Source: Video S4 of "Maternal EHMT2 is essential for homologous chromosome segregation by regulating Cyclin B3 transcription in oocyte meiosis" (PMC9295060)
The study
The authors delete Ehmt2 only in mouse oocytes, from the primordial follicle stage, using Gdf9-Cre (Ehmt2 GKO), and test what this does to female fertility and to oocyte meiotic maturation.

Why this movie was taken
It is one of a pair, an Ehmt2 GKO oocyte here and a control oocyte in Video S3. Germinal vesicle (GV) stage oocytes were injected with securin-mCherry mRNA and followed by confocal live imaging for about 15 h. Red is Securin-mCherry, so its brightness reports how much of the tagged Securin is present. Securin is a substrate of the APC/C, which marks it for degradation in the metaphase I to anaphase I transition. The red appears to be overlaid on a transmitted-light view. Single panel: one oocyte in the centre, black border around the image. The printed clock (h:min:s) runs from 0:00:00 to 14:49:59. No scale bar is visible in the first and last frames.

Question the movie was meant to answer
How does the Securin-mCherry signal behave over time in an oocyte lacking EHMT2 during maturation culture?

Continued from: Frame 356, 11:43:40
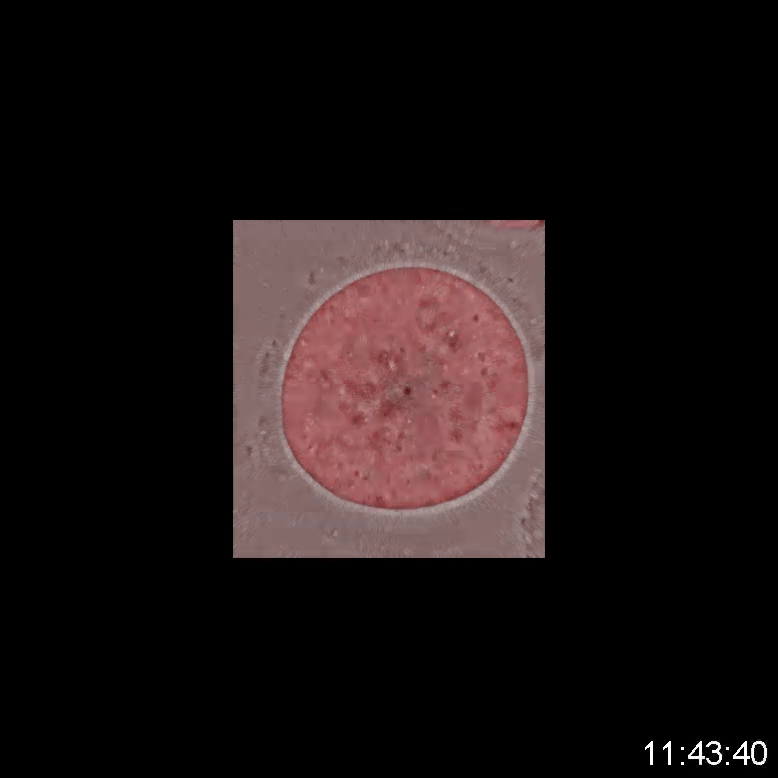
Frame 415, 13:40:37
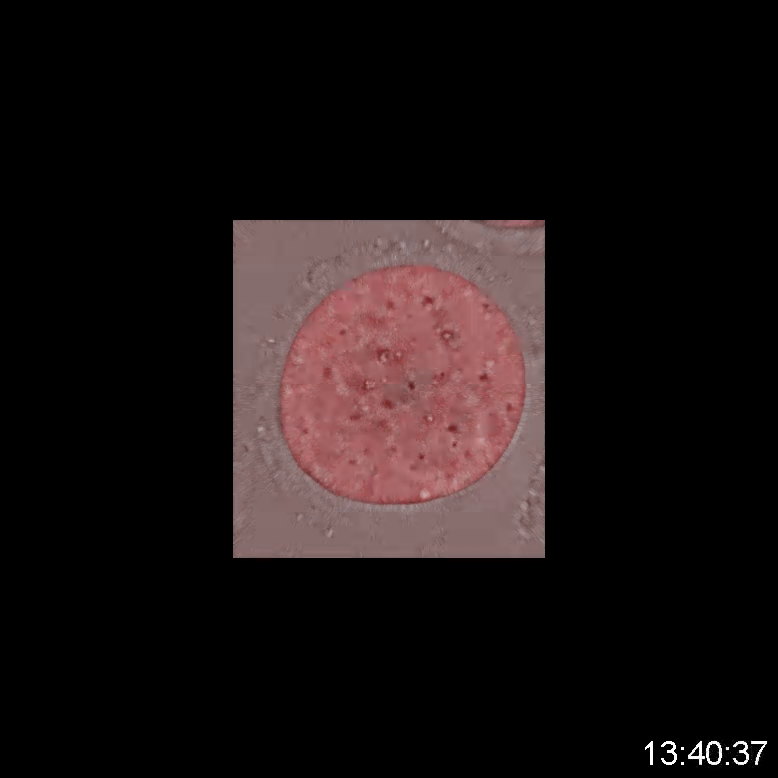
The oocyte remains before anaphase I, about eleven hours after probable germinal vesicle breakdown, with no net loss of Securin. Securin-mCherry stays high throughout the cytoplasm, even a few per cent above its level at 11:43, and no furrow or polar body forms. The paired control now behaves differently: its Securin began to fall at about 13:00 and has lost nearly half its excess over the medium by 13:40. A metaphase I delay or arrest in this oocyte is therefore becoming the likeliest reading, although the control's time of breakdown is not visible and it may simply be further along. Sustained checkpoint restraint of APC/C-CDC20 would explain the retention, as would weak APC/C activation itself; continued translation could mask some turnover, and one pair of oocytes cannot assign the cause to EHMT2 loss.

The Securin-poor central zone has become more compact but stays near the centre, and the small dark spot has kept its place beside it for two hours. The cell goes on becoming slightly oval, its short axis now about 7% shorter than its long one. Mild cortical relaxation or contact with the zona could cause this; it is gradual and is not a cleavage furrow.

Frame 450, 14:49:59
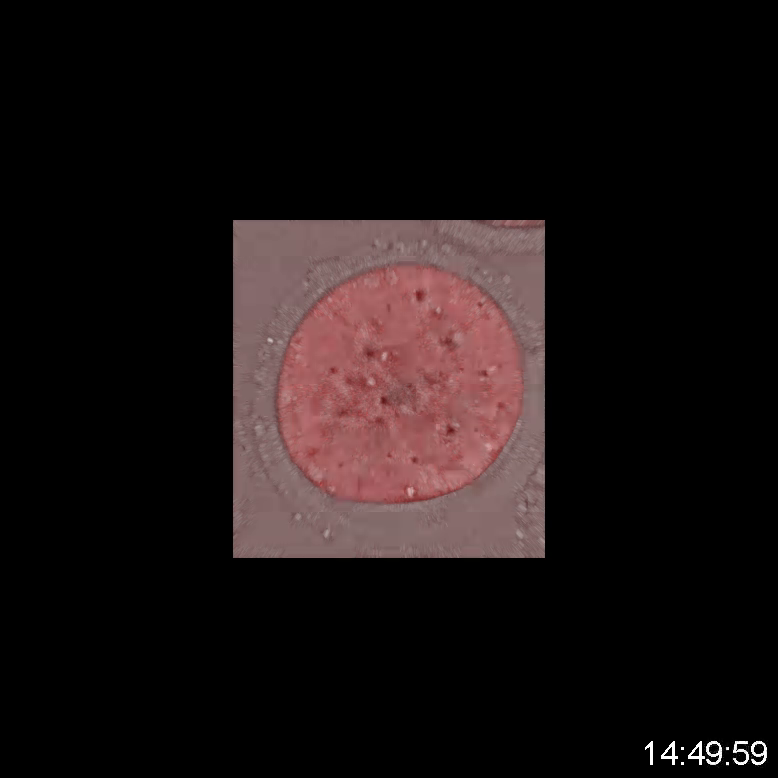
The oocyte ends the recording still undivided, about twelve hours after probable germinal vesicle breakdown, with its Securin never having undergone visible net destruction. Over this last hour Securin-mCherry creeps up by a few per cent throughout the cytoplasm, and no furrow or polar body forms; the slightly oval outline did not develop into cleavage. In the same hour the paired control brings its Securin close to the level of the medium by about 14:20 and raises a polar body by about 14:40. Prometaphase or metaphase I arrest, or at least a delay, is therefore the likeliest outcome here, with separase presumably still restrained. Persistent checkpoint signalling or weak APC/C activation would both fit. The contrast with the control supports an effect of EHMT2 loss but, as one oocyte each with unmatched breakdown times, does not prove it.

The Securin-poor central zone stays near the centre, roughly 11–13 µm across if the oocyte is 75 µm wide, with no move toward the cortex. It is now compact and nearly round, which fits clustered organelles as well as a spindle seen end-on. The dark spot beside it has faded.

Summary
Securin holds separase inactive until APC/C-CDC20 marks it for destruction; separase then cleaves arm cohesin, homologues part and a polar body forms. This EHMT2-lacking oocyte went through the accumulation half of that sequence but not the destruction half. It began as a single round cell with little Securin-mCherry. A compact body, probably the nucleolus, was visible from about 0:31 and vanished in one ten-minute imaging step at about 2:50, so germinal vesicle breakdown very probably occurred then, although no envelope was resolved. Securin-mCherry was rising by 0:31, climbed steadily until about 8:50, and then stayed level or crept up until 14:49:59. A Securin-poor central zone, either a spindle region or clustered organelles, never approached the cortex in this plane. No furrow or polar body appeared in the roughly twelve hours after breakdown. The oocyte therefore probably resumed meiosis and then stalled before anaphase I, with separase presumably still restrained.

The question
In this oocyte, Securin-mCherry accumulates and then stays high, with no visible net destruction before recording ends: near the medium at 0:00:00, clearly above it by 1:01:27, and highest in an undivided cell at 14:49:59. The paired control (Video S3) also accumulates Securin and holds it past 12:30. It then loses it from about 13:00, is near the medium by 14:20, and forms a polar body by about 14:40. The difference is thus failure to enter the destruction phase within the recording, and it shows only in the last two hours. The separase-sensor movies agree: eight of ten control oocytes show cleavage of the sensor (Video S1), against none of seven Ehmt2 GKO oocytes (Video S2). Together they point to Securin kept and separase held off without EHMT2. This movie alone leaves limits: one oocyte per genotype, unmatched breakdown times, a control that divides late, and no means of separating persistent checkpoint signalling from weak APC/C activation.

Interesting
First, Securin-mCherry matched the control until about 7:00, then kept rising for nearly two more hours while the control levelled off. Mouse oocytes normally start removing surplus Securin in prometaphase [PMC8280194], so turnover may already be weak before the missed destruction. Display scaling or mRNA dose could also explain it, so confidence is low to moderate; block translation with cycloheximide and compare Securin half-life in many oocytes.

Second, the central zone is Securin-poor here, whereas the middle of the control is not, and Securin is reported to concentrate on the meiosis I spindle [PMC8358270]. The spindle may fail to recruit Securin, or the zone may be clustered organelles. Confidence is moderate in the depletion, low in its identity; image tubulin, chromosomes and mitochondria with Securin in 3D, then test whether checkpoint inhibition (reversine) restores Securin loss.

Third, the nucleolus-like body drifted steadily off-centre between about 1:01 and 2:00, then stayed about 12 µm from the centre until it vanished. The nucleus may be poorly anchored against actin-driven forces, or the oocyte may have rolled. Confidence is low; track labelled chromatin and cortex in 3D, with and without actin inhibitors.

